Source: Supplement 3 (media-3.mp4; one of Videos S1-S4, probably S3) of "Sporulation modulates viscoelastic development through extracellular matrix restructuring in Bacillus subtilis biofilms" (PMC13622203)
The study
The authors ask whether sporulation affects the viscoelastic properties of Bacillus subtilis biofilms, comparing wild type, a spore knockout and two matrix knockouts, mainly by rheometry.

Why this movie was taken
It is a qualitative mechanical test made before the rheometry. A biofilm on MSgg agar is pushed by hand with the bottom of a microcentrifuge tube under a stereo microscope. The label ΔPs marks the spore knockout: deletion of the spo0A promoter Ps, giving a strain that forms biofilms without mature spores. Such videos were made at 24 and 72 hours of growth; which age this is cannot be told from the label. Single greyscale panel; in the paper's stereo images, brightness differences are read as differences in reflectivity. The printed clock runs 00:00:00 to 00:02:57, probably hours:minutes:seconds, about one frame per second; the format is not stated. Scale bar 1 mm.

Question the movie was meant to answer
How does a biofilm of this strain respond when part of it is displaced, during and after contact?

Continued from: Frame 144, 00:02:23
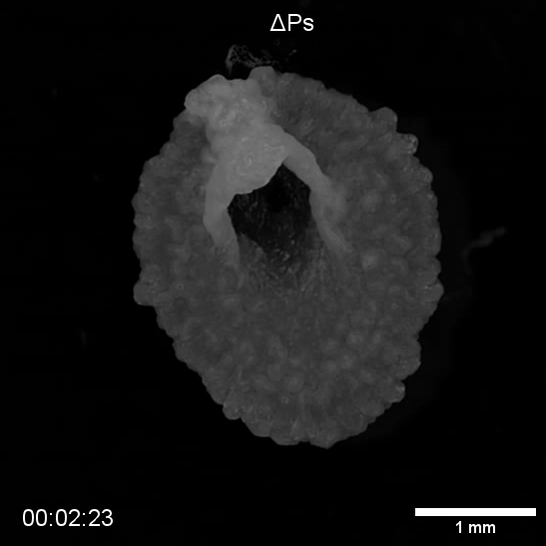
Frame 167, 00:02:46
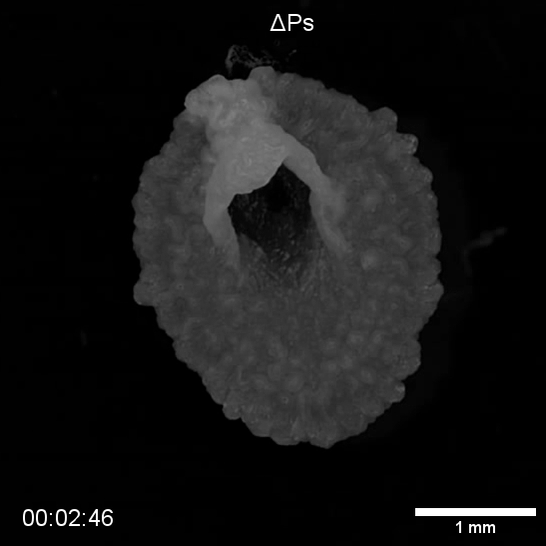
The torn biofilm again shows no visible change. The flap's lip, the rolled flank strips, the specks in the gap and the streaks at its rear all hold within about 0.02 mm, roughly two and a half minutes after the tube lifted, so any steady recoil or creep averages below about 0.13 µm per second.

This may still be short for a biofilm. A relaxation time near 18 minutes is described as common in bacterial biofilms (PMC8352988), although oral biofilms also show fast and intermediate steps (PMC3664570). Some stored strain could therefore remain in the folded matrix, held by moist contact and by adhesion of the surrounding sheet to the agar.

What the movie supports is a coherent sheet without mature spores that peeled and tore where it was pushed, sprang back elsewhere, and then kept its damage. The hand push had no measured force, so it cannot give a modulus or separate permanent matrix flow from folds that are simply stuck down.

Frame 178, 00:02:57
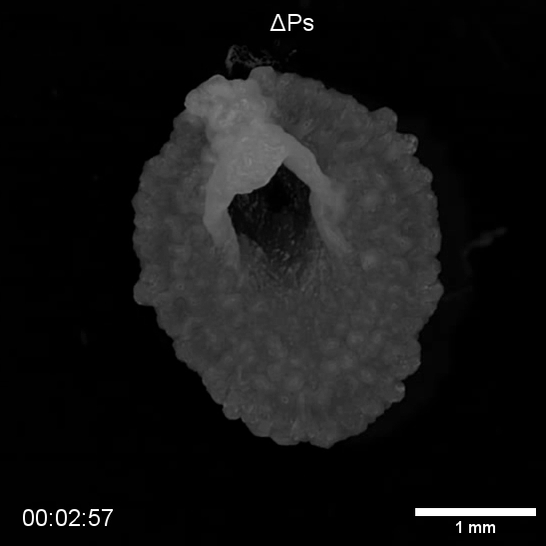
The torn biofilm does not visibly change over the last eleven seconds. The flap's lip, the rolled flank strips and the specks and streaks in the gap stay in place, so the damage persists to the end of the movie, about 160 seconds after the tube lifted.

The answer for this ΔPs colony is therefore split. The undamaged sheet moved forward with the push by a few hundredths of a millimetre and returned when the load came off, an elastic response that the underlying agar may share. The pushed patch peeled, tore and folded, and it shows no clear recovery beyond the flap's brief retreat, which drag from the withdrawing tube could explain. Matrix cohesion kept the flap joined to the sheet, while adhesion kept the rest of the colony in place. Slower relaxation, over many minutes, remains possible, and any effect of lacking spores can be judged only against wild type.

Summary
This biofilm is a sheet of *B. subtilis* cells that load each other through their secreted matrix and grip the agar from below. Deleting Ps should remove mature spores but spare matrix, and the ridged relief and coherent tearing fit that, although no frame shows cell types. The colony was intact at 0 s and did not follow the tube while it hovered or touched lightly (7-10 s). From 11 s the tube loaded the sheet and probably began stripping the layer beneath it. By 12 s lobes all round the colony were shifted forward by 0.02-0.035 mm. At 13 s the patch ahead of the tube was peeling and the rest partly relaxed. At 14 s, with the tube lifted, the undamaged sheet was back in place to within about 3 µm, but a gap with a thin, specked residue lay open beside a folded flap. A second push gathered the flap and moved the nearby margin outward (15 s). The flap's lip drew back at 16 s, by recoil, slumping or drag from the tube. The plate shifted at 17 s. The torn sheet then held its shape to 177 s, apart from about 0.01 mm of early settling at the lip and a little shrinking of the film beyond the margin.

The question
The movie answers this partly. During contact, the sheet carried load across the whole colony (11-13 s) and failed locally: it lost grip on the agar, tore, and bunched into a connected flap with rolled flanks (clearest at 14 and 15 s). After contact, the undamaged part sprang back within about a second, whereas the gap stayed open, the folds stayed down, and part of the margin stayed up to about 0.1 mm outside its old outline; 74 and 177 s look the same. That much is clear for this colony. Whether the matrix or the agar beneath supplied the spring is not, and torn connections, permanent matrix flow and moist folds sticking down would all prevent recovery of the rest. Force was unmeasured, the colony's age is unknown, and relaxation over many minutes was not followed. In the paper's wild-type clip the sheet also peels and tears, but after release its bulged margin creeps back by about 0.03 mm over some ten seconds and its gap visibly narrows, whereas the gap here changes by only about 1%. One clip each, with unmatched pushes, cannot assign this difference to spores.

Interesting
1. The colony moved forward under the tube and returned when it lifted. This separates recoverable strain from fracture within one push. The motion is certain, its cause is not: agar shearing with the attached biofilm could explain all of it. Put beads in the agar surface and in the biofilm, and track both during a controlled push.

2. The gap floor is nearly bare only beside the flap; elsewhere it keeps a thin residue that grades, streaked and speckled, into intact biofilm at the rear. Adhesion may fail in one place and the layer itself in another, perhaps because thickness or matrix varies. Moderately sure; the tube's changing depth could also explain it. Image the floor with fluorescent cells and matrix stain, using a controlled probe.

3. The lobed margin, fine ridges, filmy loops and lack of creep resemble the paper's ΔpgsB clip, which lacks poly-γ-glutamate, more than wild type. In other work, high poly-γ-glutamate production goes with high spore formation, and colonies without it form only microscale ridges (PMC12934947). This strain may make less of that water-holding polymer, so its mechanics need not reflect spores alone. A guess from appearance; measure poly-γ-glutamate in ΔPs and wild-type colonies.

